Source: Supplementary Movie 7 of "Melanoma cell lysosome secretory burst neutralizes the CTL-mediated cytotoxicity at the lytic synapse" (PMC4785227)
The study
The authors film human CD8+ CTL clones, specific for a cytomegalovirus pp65 peptide, meeting cultured target cells, and examine the target cell's side of the contact, including its late endosomes and lysosomes.

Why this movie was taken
It is the no-antigen condition, to compare with melanoma cells pulsed with the peptide. The targets are D10 cells, a human metastatic melanoma line, left unpulsed. CTL were preloaded with the dye CMFDA (green). The medium contains 8 µg/ml avidin-sulforhodamine (Av-SRho, shown in pseudo colour), which binds serglycin proteoglycans exposed at the cell surface when vesicles fuse with it; the authors use it to report lysosomal vesicle exposure and uptake. The cells also appear in a grey image. Single panel, spinning-disk confocal microscope, 37 °C. The printed clock runs from 00:00 to about 31:07 (read as min:s). Scale bar 5 µm.

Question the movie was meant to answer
Does Av-SRho signal on melanoma cells change when CTL touch them in the absence of the antigenic peptide, and if so, when and where?

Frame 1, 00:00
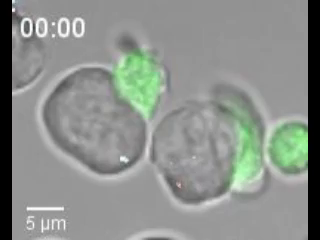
Human CTL are touching D10 melanoma cells that carry no pp65 peptide, so their T cell receptors should find no cognate ligand. A CTL normally crawls over a target, holding on through integrins such as LFA-1 while its receptors sample peptide-MHC. Known from other work, recognition triggers polarised release of perforin and granzymes, and the calcium entering through perforin pores can drive the target's lysosomes to fuse with its plasma membrane. Av-SRho in the medium would mark serglycin exposed by such fusion and any label then taken back in. CTL granules also contain serglycin, so signal at a contact would not by itself identify the donor cell. This movie asks whether contact alone produces it.

Contact is already established. One CMFDA-loaded CTL lies against the first melanoma cell, tapering toward the gap between the two targets, with a dye-poor protrusion at its opposite end that may be a uropod. A second is spread in a crescent along its target's flank, showing that broad adhesion does not need added antigen; a third is round and apparently unattached. Av-SRho is limited to a few puncta on or in the melanoma cells, away from both contacts, probably basal uptake or exposure. Both targets look intact, without blebs.

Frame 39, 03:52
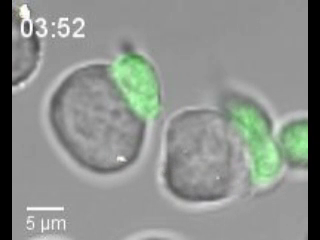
The CTL are remodelling their contacts without tightening them, as expected of integrin-based scanning with no strong receptor signal to stop it. The CTL on the second melanoma cell first stretches a thin, dye-poor tip along its target, then draws in and rounds that end. By 03:52 its dye-filled body stands off the target there, across a pale strip that could be thin melanoma margin or dye-poor CTL edge. Its opposite end still touches, so this is partial loosening, not detachment. The first CTL stays attached but loses its taper and becomes oval.

The second melanoma cell becomes boxier and moves away from the first, mostly late in the interval; CTL traction or its own contraction could do this. Neither target blebs. Av-SRho does not build up at either contact. In the first target, the distant spot fades by 01:22, is absent for about half a minute, and returns near the same edge from 02:00, elongated at first; a vesicle leaving and re-entering the focal plane would do this. Faint puncta in the second target also come and go. Brighter material beside an edge cell has no visible CTL next to it.

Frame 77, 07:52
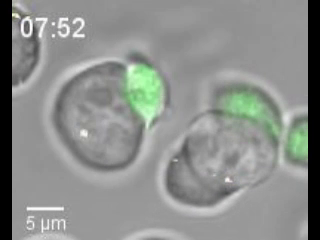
The second melanoma cell is redistributing its contents while Av-SRho still fails to build up at either contact. Granular cytoplasm fills the pale strip by 05:15, so that strip was probably melanoma margin, and the earlier reading of CTL loosening there should be dropped. From 05:52 an arc separates the rounded body from a smoother lobe left on the side away from the CTL. Cortical contraction driving bleb-like flow could do this, but so could tilting or folding. The first target keeps its form, so CTL contact alone does not explain it.

This target's CTL gathers its body at one end of the contact and draws the other into a thin tail, consistent with continued crawling. The first CTL compacts, ending with a short point.

Av-SRho puncta turn over in both targets: in the first, an interior spot appears by 04:30, coexists with the old one, then outlasts it. In the second, puncta brighten and multiply modestly far from the CTL, consistent with basal endocytic traffic or movement through focus.

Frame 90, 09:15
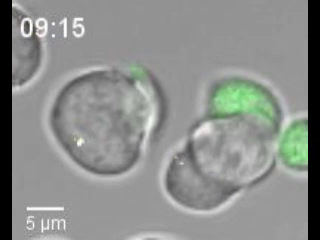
The first CTL is probably crawling above or below its melanoma cell, with no sign that it has stopped to form a stable synapse. Its CMFDA fades gradually from about 08:15, leaving faint signal over the target's edge, while a neighbouring outline still hugs the flank. Dye appears in its protrusion as the body fades, so the earlier "dye-poor uropod" may partly have reflected height. Dye leakage remains possible, but bleaching is unlikely because the other CTL do not fade likewise. The second CTL brightens and looks fuller abruptly at 09:15, when focus also seems to shift, so I would not call that spreading.

Av-SRho still does not build up at the contacts. In the second target, a punctum on the smoother lobe, away from the CTL, brightens by 08:07, persists, then weakens at 09:15 as the lower puncta vanish. The first target keeps its distant spot. The smooth pale strip beside the first CTL and the pale shoulder of the second target are probably refractile edges.

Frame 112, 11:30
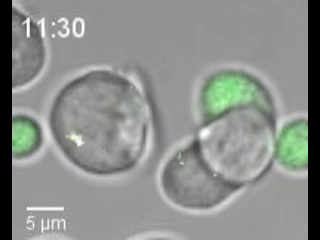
The melanoma cells keep moving and clustering Av-SRho-labelled vesicles, mostly away from the attached CTL. In the first target, a second spot shows near the lower edge from 09:52 to 10:22 and is lost without joining the first. A round CTL arrives on that side by 10:22, and at 10:45 a new spot appears at the edge facing it, then joins the old one in a larger cluster by 11:30. Endosome movement or fusion could do this, as could fresh uptake or motion through focus. A cue from the round CTL is possible, but a gap of about 3 µm still separates the two cells.

A small punctum at this target's edge, beside the first CTL's protrusion, is present from 09:37 to 11:07, then weakens without spreading. It could come from either cell. The protrusion loses its dye and slims as that CTL probably keeps crawling out of focus.

The second CTL gathers toward the cleft between its target's rounded body and smoother lobe, its dye-filled tail fading. From about 10:00 another round CTL lies flush against the rounded body, with no label at that contact. The cleft sharpens, suggesting constriction or folding; puncta on the lobe flicker and modestly increase, away from the CTL.

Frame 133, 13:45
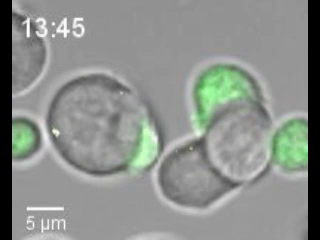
The first CTL is still crawling over its melanoma cell. A pale bulge swells on the target's flank by 12:15, and CMFDA fills it from 12:37, leaving a dye-rich wedge in the gap between the two targets by 13:45. If this is the same cell, it retained its dye and simply left focus, so leakage now looks unlikely; a different CTL arriving from above or below is possible.

The second CTL changes direction. From about 13:00 it pushes a dye-filled process down to the cleft between its target's body and lobe, so it is still searching rather than locked in a synapse.

In the first target, the Av-SRho cluster splits, shrinks and moves to the edge facing the round CTL, across a gap of roughly 2–3 µm. This suggests vesicle transport more than new exposure. A faint punctum flickers at the upper tip of the first CTL's wedge at 12:45 and from 13:07 to 13:37, then is gone; it is the only label right at that contact. In the second target, puncta fade and reappear; one brightens at 13:45 within a few micrometres of the new process, but it remains a small spot, and neither contact accumulates label.

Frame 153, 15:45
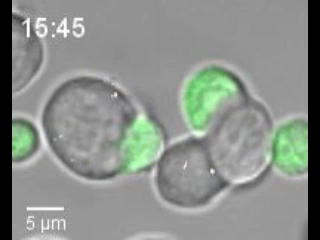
The first CTL is settling between the two melanoma cells while keeping its cytoplasm intact. Its CMFDA wedge widens steadily into a full body that fills the earlier pale bulge, which supports a cell crawling back into focus rather than leaking dye. It lies broadly against the first target and now also abuts the second target's lobe. The second CTL keeps its tip at the cleft while its body becomes kidney-shaped. A pale strip widens along the target, but as before this could be melanoma margin, so I would not call it detachment.

Melanoma vesicles keep redistributing. In the first target, the cluster facing the round CTL breaks into faint spots after 15:00, while small puncta strengthen along the upper edge. The brightest lies about 4 µm from the first CTL, but fainter ones flicker within 1–2 µm of its upper tip between 14:22 and 15:37, too briefly to count as accumulation. In the second, the spot near the CTL tip is gone by 14:00; another persists beside the cleft from 14:22, and an elongated signal appears inside the lobe by 15:30, perhaps a tubular or moving endosome. No contact accumulates Av-SRho, despite broad apposition.

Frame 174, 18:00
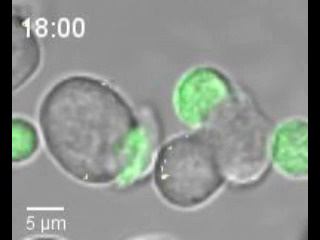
The first CTL is repolarising and crawling back over its melanoma cell. Its CMFDA spreads over that target's margin from 16:15, then the dye-filled body narrows and sends a process around the lower flank, leaving a pale outline facing the second target. That outline may be a dye-poor rear or cell body out of focus. The second CTL rounds up but keeps its tip near the cleft.

Av-SRho now gathers along the second target's lobe, at and below its contact with the first CTL. A punctum appears at that edge by 16:15, and several line it from 16:52 onward, while signals inside the lobe and beside the cleft fade. Vesicles moving to the cortex could explain this, as could fresh exposure, CTL material or refocusing. It is the first local enrichment near a contact, but it stays punctate. The first target's lower-edge spot brightens, then weakens, away from the CTL.

The second target's rounded body loses its crisp outline and the cleft blurs, through reshaping or tilting; the smooth lobe could even be a separate cell.

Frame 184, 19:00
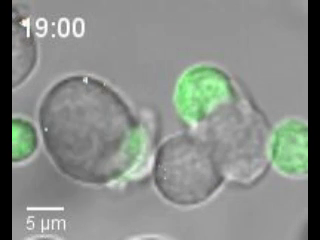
The Av-SRho-labelled vesicles at the second target's contact-facing lobe edge do not hold their place. The brightest puncta weaken from 18:15 and only faint dots remain by 19:00, with no spread along the membrane. That favours transient vesicle clustering or passage through focus over sustained lysosome exposure, although uptake and dispersal remain possible.

Label in the first target also turns over quickly. Its lower-edge spot is gone by 18:07; a punctum then appears just inside the edge facing the round CTL by 18:15 and strengthens by 18:45, when another appears along the upper edge. The round CTL is now very close, so local exposure cannot be excluded, but the second new spot lies away from any CTL, as basal traffic would.

The first CTL's CMFDA fades again while its pale, uneven margin persists along the target. Having seen its dye return before, I read this as crawling out of focus, not lysis. The second CTL stays attached, its tip still at the cleft. Neither target blebs.

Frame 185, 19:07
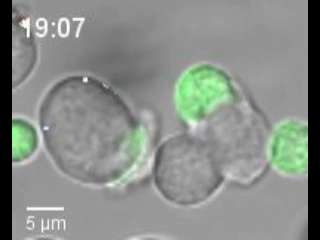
The melanoma cells show only small changes in labelled vesicles over these seven seconds, and the CTL hold their contacts essentially unchanged. In the second target, the last faint Av-SRho dots along the lobe edge facing the first CTL are no longer visible. This extends their earlier fading and fits vesicles dispersing or leaving the focal plane; it gives no sign of lasting exposure at that contact.

In the first target, the upper-edge punctum persists and looks more compact, while weak signal farther along the same margin now forms a short, broken line. Vesicles lying close under the cortex could produce this, as could a little label on the surface, but the change is near frame-to-frame flicker and lies several micrometres from the first CTL's dye-filled body. The punctum facing the round CTL remains small and does not spread. A blurred shadow beside this target is probably something passing out of focus, so slight optical changes in its signal should not be over-read.

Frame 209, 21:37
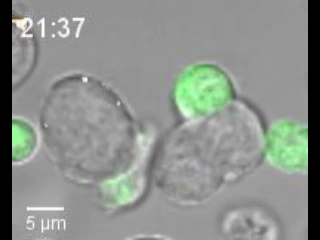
The first CTL is crawling around its melanoma cell rather than stopping to form a synapse. CMFDA first runs as a thin band along the flank. From 20:00 it gathers at the lower end, and by 21:37 it fills a broad body with short protrusions, trailing a slender, dye-poor tail between the targets. The pale outline seen earlier was therefore probably this cell's rear, as in a uropod.

The second target loses its deep cleft: an arc crosses the lobe by 20:22, then body and lobe share a smoother, granular outline by 21:37. Relaxing cortical tension could do this, as could tilting or two overlapping cells. Its CTL draws in its tip and rounds up, still attached.

Av-SRho stays punctate. A spot inside the lobe, away from CTL, appears by 20:00, holds its place until about 21:15, then blinks out and back, as a lasting vesicle at the edge of focus would. The first target keeps its upper-edge punctum and gains another on its upper flank by 21:30; a faint spot 4–5 µm ahead of the CTL shows only from 20:22 to 20:45. The CTL's path gains no lasting label, so moving contact alone still triggers no visible sustained lysosome exposure.

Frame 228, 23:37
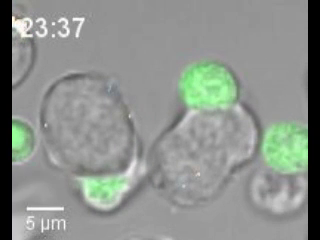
The first CTL completes its move to the lower end of its melanoma cell and spreads there, probably through integrin adhesion. CMFDA leaves its tail by 22:00. The dye-filled body then flattens into a broad, straight interface by 23:00, while the pale rear slims and slides down the gap. A synapse can look like this, but Av-SRho does not build up at the interface, and shape alone does not show T cell receptor signalling.

The second target reshapes again: a notch returns below its far shoulder by 22:37, which becomes smooth and pale as granular cytoplasm withdraws. Local cortical contraction could do this, as could tilting, so the outline seen at 21:37 was not a lasting relaxation. Its attached CTL stays rounded over a narrower contact. The target's flank also draws away from the round CTL that had lain against it, opening a gap of about 1 µm and ending that contact without gathered label.

Av-SRho vesicles turn over mostly away from the CTL. The first target's upper-edge punctum weakens and a faint patch follows nearby from 23:15, perhaps dispersed or defocused vesicles; its flank punctum fades about 22:45, and one shows some 2 µm lower by 23:22. In the second target, the lobe spot returns in place by 21:45 and persists, joined by another from 22:37, consistent with long-lived endosomes.

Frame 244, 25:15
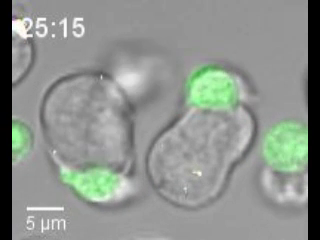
The first CTL keeps migrating around its melanoma cell, so the broad interface at 23:37 was not a lasting synapse. From 24:30 it pushes a CMFDA-filled process up the flank toward the round CTL, while its pale rear retracts from the gap between the targets. This fits a leading edge advancing by actin assembly with the uropod drawn in behind. The second CTL, still attached, grows a thin dye-poor projection over its target's shoulder, probably a lamella or uropod.

Another cell crosses the first melanoma cell out of focus. A blurred body with a long, thin tail comes in near the first CTL from 23:45 and emerges beyond the target's upper flank by 25:15, covering about 22 µm in 90 s without pausing. Its shape suggests a polarised CTL passing above or below the target, though no dye confirms this yet; human T cells crawl at about 5 µm/min on average on ICAM-1, with faster bursts (PMC3428288), so drift may help.

Av-SRho stays punctate. By 25:00 a spot appears at the first target's edge, about 2–3 µm ahead of the first CTL's dye-filled tip, and persists without spreading. Local exposure or CTL material is possible, but another spot arises at the top edge, far from any dye-filled CTL. The flank punctum persists until the crossing blur hides it. A spot inside the second target elongates, perhaps a moving or tubular endosome.

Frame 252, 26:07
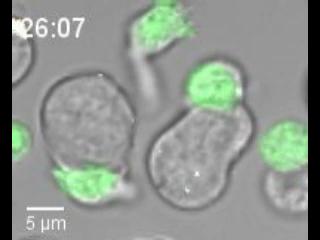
The cell that crossed the first melanoma cell is a CTL, polarised and probably crawling away; I will call it the third CTL. Its blurred body sharpens by 25:37 and shows CMFDA from 25:45, with ruffled protrusions facing away and a long, dye-poor uropod trailing toward the gap. Settling or drift may add to its movement, but its steady passage suggests that contact, if any, did not arrest it. In other work T cell receptor engagement stops migration and costs T cells their uropod (PMC2928276), so the intact uropod argues against strong recognition.

The first CTL broadens under its target with its pale rear still trailing. The second retracts its thin projection by about 25:37 and stays attached.

Av-SRho remains punctate. The spot ahead of the first CTL is lost by 25:45, and a short streak flashes at that CTL's contact edge from 25:52 to 26:00; brief exposure is possible, but nothing is sustained. A small spot visible from 25:22 on the flank near the departing CTL lies within about 1.5 µm of a punctum seen before it passed, so it was probably already there. Spots inside the second target become compact, probably moving or reoriented endosomes.

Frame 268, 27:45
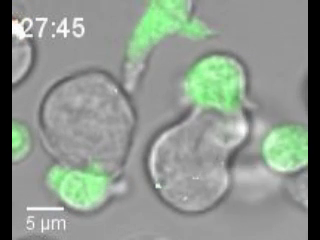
The third CTL keeps moving off, but its rear is probably still tethered near the first melanoma cell. Its CMFDA-filled body elongates and sends out a pointed process by 27:00, while the dye-poor uropod shortens, sharpens, and swings until its tip nearly meets the target's upper flank. Dye enters the uropod's base from 27:30, as contraction drawing the rear forward would produce. Its departure is therefore less complete than I suggested.

The first CTL gives up its broad interface, gathering into a rounder body with blunt processes on the target, consistent with continued searching. The second stays attached. Faint CMFDA appears over its target's shoulder by 27:15, either a process of this CTL or another cell out of focus, as the blurred material there at 27:45 allows. That target's notch deepens without blebbing.

Av-SRho brightens at the second target's far edge, away from CTL, consistent with basal traffic. A tiny punctum shows on and off at the first CTL's contact edge between 26:37 and 27:00, then is lost. At 27:45 the first target's top punctum is gone and one lies about 2 µm from the uropod tip: movement or local exposure, but no accumulation.

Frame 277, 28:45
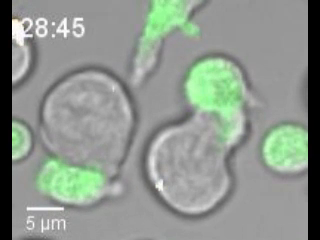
The second CTL is extending a process over its melanoma cell, so it is still exploring while attached. CMFDA links its body to the pale shoulder by 28:07 and strengthens there through 28:45, after the blurred material has cleared, so another cell passing over is less likely. The smooth shoulder, and the notch beneath it, which I had assigned to the melanoma cell, may therefore be at least partly this CTL's dye-poor edge.

The first CTL flattens into an oblong along its target, rebuilding a broad interface. The third CTL's uropod tip pulls clear as dye fills more of its base, consistent with its rear releasing.

Av-SRho enlarges modestly at the second target's far edge, while its interior spots vanish by 28:07 as focus seems to shift, so their loss need not be exocytosis. The first target's spot near the departed tip disappears, then one returns there by 28:45 without growing. No contact accumulates label, and neither target blebs.

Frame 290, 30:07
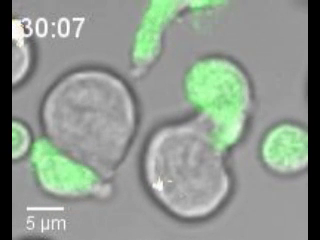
The first CTL is repolarising again and crawling up its melanoma cell's flank, so the broad interface at 28:45 was another passing contact. By 29:07 it pushes out a CMFDA-filled knob, joined to the body by a neck. The body then follows and merges with it, leaving a slanted wedge whose tip reaches the round CTL by 30:07, its pale rear trailing. Actin-driven protrusion followed by rear contraction would produce this order.

The second CTL keeps filling the shoulder with dye down to the notch and loses its thin outer projection by about 29:37. The dye rises steadily within a nearly unchanged outline, so the shoulder is now mostly CTL. Whether it was a dye-poor lamella all along, or the CTL has advanced over melanoma margin, stays open. The third CTL's cytoplasm fills its uropod almost to the tip, though the tip has barely moved off.

In the first target, the edge punctum vanishes and an interior spot lasts only seconds. In the second, a faint spot flickers from 29:22 beside the far-edge cluster, away from CTL, as basal endocytic traffic would. No contact accumulates Av-SRho.

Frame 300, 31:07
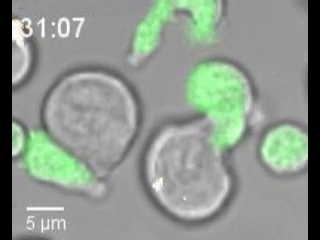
The first CTL is still crawling up its melanoma cell's flank as the movie ends. Its CMFDA-filled front broadens against the round CTL while the body tapers behind it and the dye-poor uropod follows, the polarity expected of actin protrusion in front and contraction at the rear. The second CTL stays attached but pushes out a small dye-poor protrusion on its free side from 30:37, so its cortex remains active. The third CTL draws its uropod tip farther from the first target while a dye-filled arm, probably its own, curves down toward the second CTL; another cell entering focus is possible.

Av-SRho persists in the second target's far-edge cluster. The neighbouring spot is gone by 30:22 and a tiny one appears inside the cell at 31:07, both away from its CTL, as basal traffic would.

Across 31 minutes, repeated contact without peptide produces no sustained Av-SRho build-up at any interface in this focal plane, and neither target visibly blebs. Touch and adhesion alone therefore seem insufficient, though brief, small exposures cannot be excluded.

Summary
A CTL crawls over a target through integrin adhesion while its T cell receptors sample peptide-MHC. Strong recognition would normally stop it (PMC2928276) and trigger granule release. Here no pp65 peptide was added, and the CTL kept moving. The first CTL starts on one flank of its melanoma cell (00:00), fades as it probably leaves focus (08:15–11:30), and returns by 15:45. It then rounds the lower end (21:37–26:07) and climbs the opposite flank by 31:07. Broad interfaces at 23:37 and 28:45 do not last. The second CTL stays attached but changes shape repeatedly, spreading a CMFDA-filled process over its target's shoulder after 28:07. A round CTL lies flush against the second target from about 10:00 to 22:15. Another, polarised CTL crosses the first target out of focus (23:45–25:15) at about 15 µm/min and moves off. The melanoma cells reshape without visible blebbing. Their Av-SRho puncta appear, cluster, blink and vanish, mostly away from CTL, consistent with basal endosome traffic, although focus shifts also contribute.

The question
Av-SRho changes, but I saw no sustained build-up where CTL touch the melanoma cells. Frames at 00:00, 19:07, 26:07 and 31:07 show contacts with little or no label. The cluster at 11:30 in the first target lies inside the cell, on the side facing a round CTL across a gap; the one at 31:07 in the second lies far from its CTL. Exceptions near contacts are small and brief: puncta near the first CTL at 09:37–11:07 and 12:45–13:37, along the second target's lobe at 16:15–19:00 (under 1 µm² in all), and at or just ahead of the first CTL at 25:00–27:00. In the pulsed D10 cell of Supplementary Movie 6, by contrast, label is at the contact within about a minute and spreads over the blebbing cell within five; in Movie 14 (control shRNA, pulsed) it stays concentrated there for many minutes. The movie therefore answers the question largely in the negative. Contact had already begun at 00:00, only two targets are followed in one shifting focal plane, and the displays differ, so weak diffuse label could be missed.

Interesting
1. The first CTL travels slightly more than halfway around its target without visibly leaving it. Adhesion may favour continued searching of one cell over moving on. The path is fairly certain despite the focus gap; the mechanism is a guess. LFA-1 or ICAM-1 blockade, with volume imaging, would test it.

2. The second target forms a deep cleft (11:30) and later a smoother, waisted outline (26:07). Cortical contraction, perhaps in response to CTL forces, could do this. My confidence is low, because tilting, overlapping cells or the CTL's own edge could mimic it. Separate membrane labels, myosin imaging and traction measurements with and without CTL would help.

3. Av-SRho puncta differ in lifetime: one spot inside the second target keeps its place for about 8 min (20:00–28:00), while clusters in the first form and split within minutes (10:45–15:45). Melanoma cells may expose and recycle serglycin constitutively; D10 cells imaged without CTL (Supplementary Movie 4) also carry moving puncta. Whether the first target's cluster moved toward the round CTL by chance is unknown. Changing puncta are certain; their origin is not. Dye pulse-chase with LAMP1 or Rab markers, and serglycin knockout in each cell type, would test this.

